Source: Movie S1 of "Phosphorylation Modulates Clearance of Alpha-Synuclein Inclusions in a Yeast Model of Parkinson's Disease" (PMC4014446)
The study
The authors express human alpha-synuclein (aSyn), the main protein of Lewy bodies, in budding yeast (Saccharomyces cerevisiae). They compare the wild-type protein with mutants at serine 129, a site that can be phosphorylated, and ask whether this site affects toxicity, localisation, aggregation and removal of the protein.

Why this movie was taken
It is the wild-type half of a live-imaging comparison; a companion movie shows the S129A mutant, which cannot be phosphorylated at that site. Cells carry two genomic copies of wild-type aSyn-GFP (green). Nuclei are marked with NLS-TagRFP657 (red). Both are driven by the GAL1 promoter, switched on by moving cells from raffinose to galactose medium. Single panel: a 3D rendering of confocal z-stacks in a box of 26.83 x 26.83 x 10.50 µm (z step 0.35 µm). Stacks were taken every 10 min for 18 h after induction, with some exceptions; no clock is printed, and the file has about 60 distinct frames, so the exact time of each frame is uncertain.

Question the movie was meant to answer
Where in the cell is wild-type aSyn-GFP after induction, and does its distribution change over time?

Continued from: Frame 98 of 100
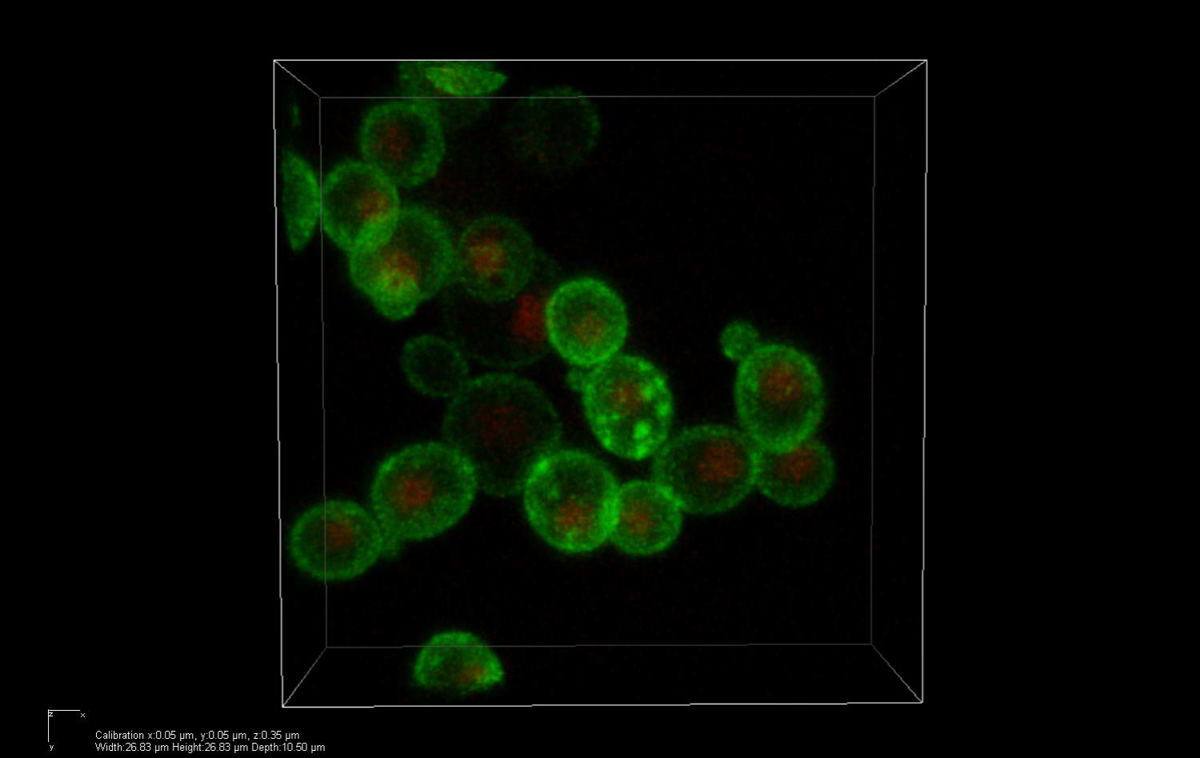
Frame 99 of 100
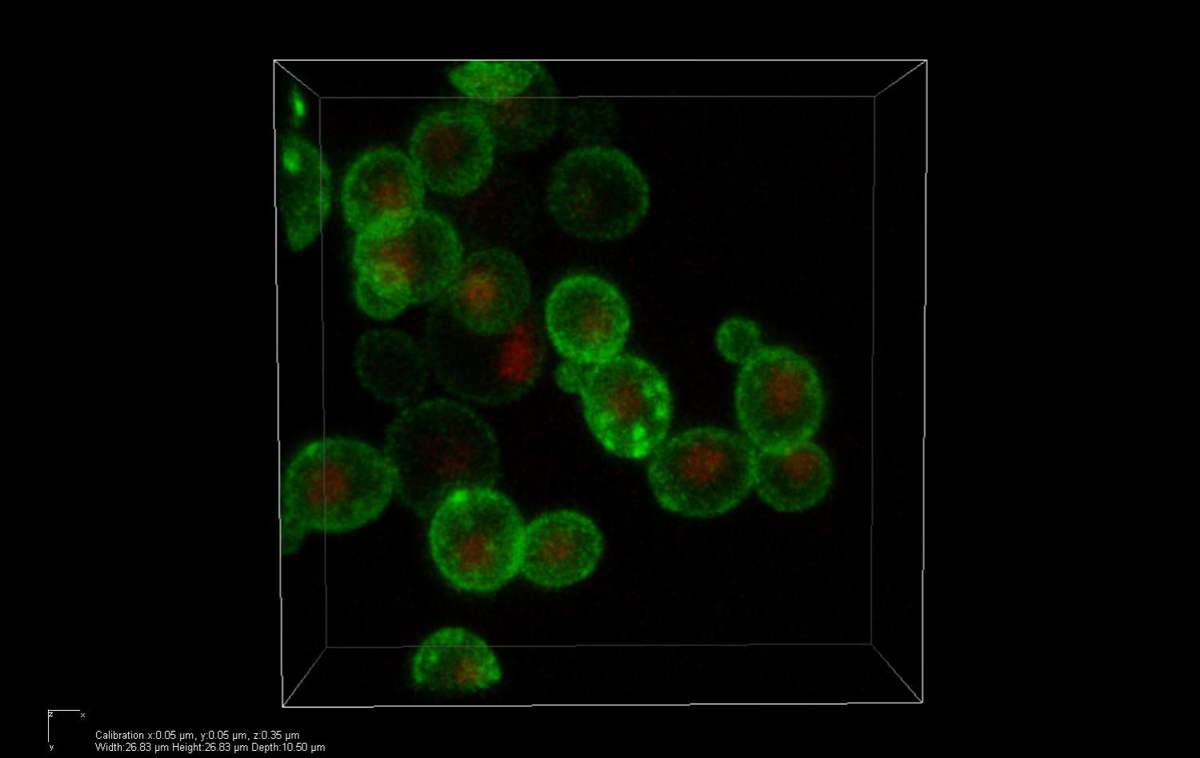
The colony keeps adding buds, and its foci still rearrange without spreading into young cells. The bump between the neighbour and her daughter is now a rounded, rimmed bud without a distinct focus. Either could be its parent: in other work, haploid yeast often bud beside the last division site, and both carry that site here. The left-hand cell's bud also enlarges, while the buds of the bright mother and the far daughter's partner grow only slightly, with no clear NLS patch yet.

In the neighbour, the strong inner focus is no longer distinct, and her foci lie mostly near the edge, again fitting mobile clusters, though rotation could contribute. The lower daughter has a sharper edge focus where she overlaps the bright mother, while her nucleated daughter has only rim and diffuse aSyn. They move several micrometres together, so they probably remain attached.

The weak mother and upper dim cell regain rim signal, supporting depth drift over aSyn clearance.

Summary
Galactose switches on GAL1-driven aSyn-GFP. The protein has no transmembrane segment but binds acidic membranes through its N-terminal region. Clock time is uncertain: the file holds 63 distinct stacks, which span about 10 h at one per 10 min, or 18 h at about 17 min each. aSyn is already on the plasma membrane in the first frame, richest where a bud is about to emerge (frames 1–5), while neighbours show almost none. Rims brighten, and by frame 25 the budding mother has divided her nucleus. By frame 37 (about 4–7 h into the movie), the stronger expressers add cytoplasmic foci without losing their rims. From frame 48 onward, foci repeatedly move, fade, split and regroup, which fits mobile vesicle clusters better than rigid aggregates, though rotation and depth drift contribute. New buds receive aSyn rims and nuclei, but foci mostly stay in the parent (frames 61–93). The bright mother, the first cell to form a clear focus, returns from depth without foci and buds again (frames 93–99). By frame 99 about 25 cells and buds are visible, including cut-off ones, from about five at the start. Focus-bearing cells have kept dividing, so this dose does not stop the cell cycle.

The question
Wild-type aSyn-GFP goes mainly to the plasma membrane, with a weaker diffuse internal signal and no clear nuclear accumulation. Its distribution changes: rims almost alone early (frame 5), rims plus foci in stronger expressers later (frames 37 and 72), then rims in most cells with changing foci in a few (frames 91 and 99). The shift adds foci to the membrane pool rather than replacing it, and in at least one cell it appears to reverse.

The movie answers location clearly and change over time partly. Projection overlap, drift and uncertain timing limit focus tracking, and GFP cannot separate protein aggregates from vesicle clusters. This movie alone cannot show what serine 129 does. In the companion S129A movie, rims also come first, but foci then enlarge and persist as big inclusions, most rims become hard to see, and few new cells are added. That contrast fits a role for serine 129 in keeping foci small or clearing them; other yeast work links its phosphorylation to clearance of inclusions (PMC4920419). One field of each, with uneven expression and saturated S129A signal, cannot exclude a dose difference.

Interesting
1. Mothers retain foci while passing on nuclei (frames 25, 69, 75, 91); daughters such as the neighbour develop foci later. In other yeast work, neck geometry and tethering to mitochondria keep stress aggregates in the mother (PMC4635334). Moderately sure, as overlap hides some buds. Test: track foci with a bud-neck marker, then disrupt actin or formins, with mild doses that still allow budding.

2. Weak expressers and their likely progeny keep thin rims and lack clear foci through several divisions, suggesting a dose threshold and a partly inherited expression state. The weak mother delivers nuclei at a steady pace, near frames 36, 56, probably 77, and 96, about every 12–13 stacks. Moderately sure, though depth affects brightness and parentage is sometimes uncertain. Test: titrate expression using an inducible promoter, with a second GAL1 reporter, in microfluidic lineages.

3. Foci disperse and re-form within living cells (frames 48–55 and 93–99), and the bright mother's inner focus, more than twice as bright as her rim at frame 78, is absent at frame 93 although her rim and nuclear signal have nearly recovered. They may be dynamic vesicle clusters rather than end-stage aggregates. Fairly sure they rearrange, less sure they dissolve. Test: photobleaching recovery, Rab or lipid co-markers, correlative electron microscopy, and galactose shut-off with autophagy or proteasome blocked.

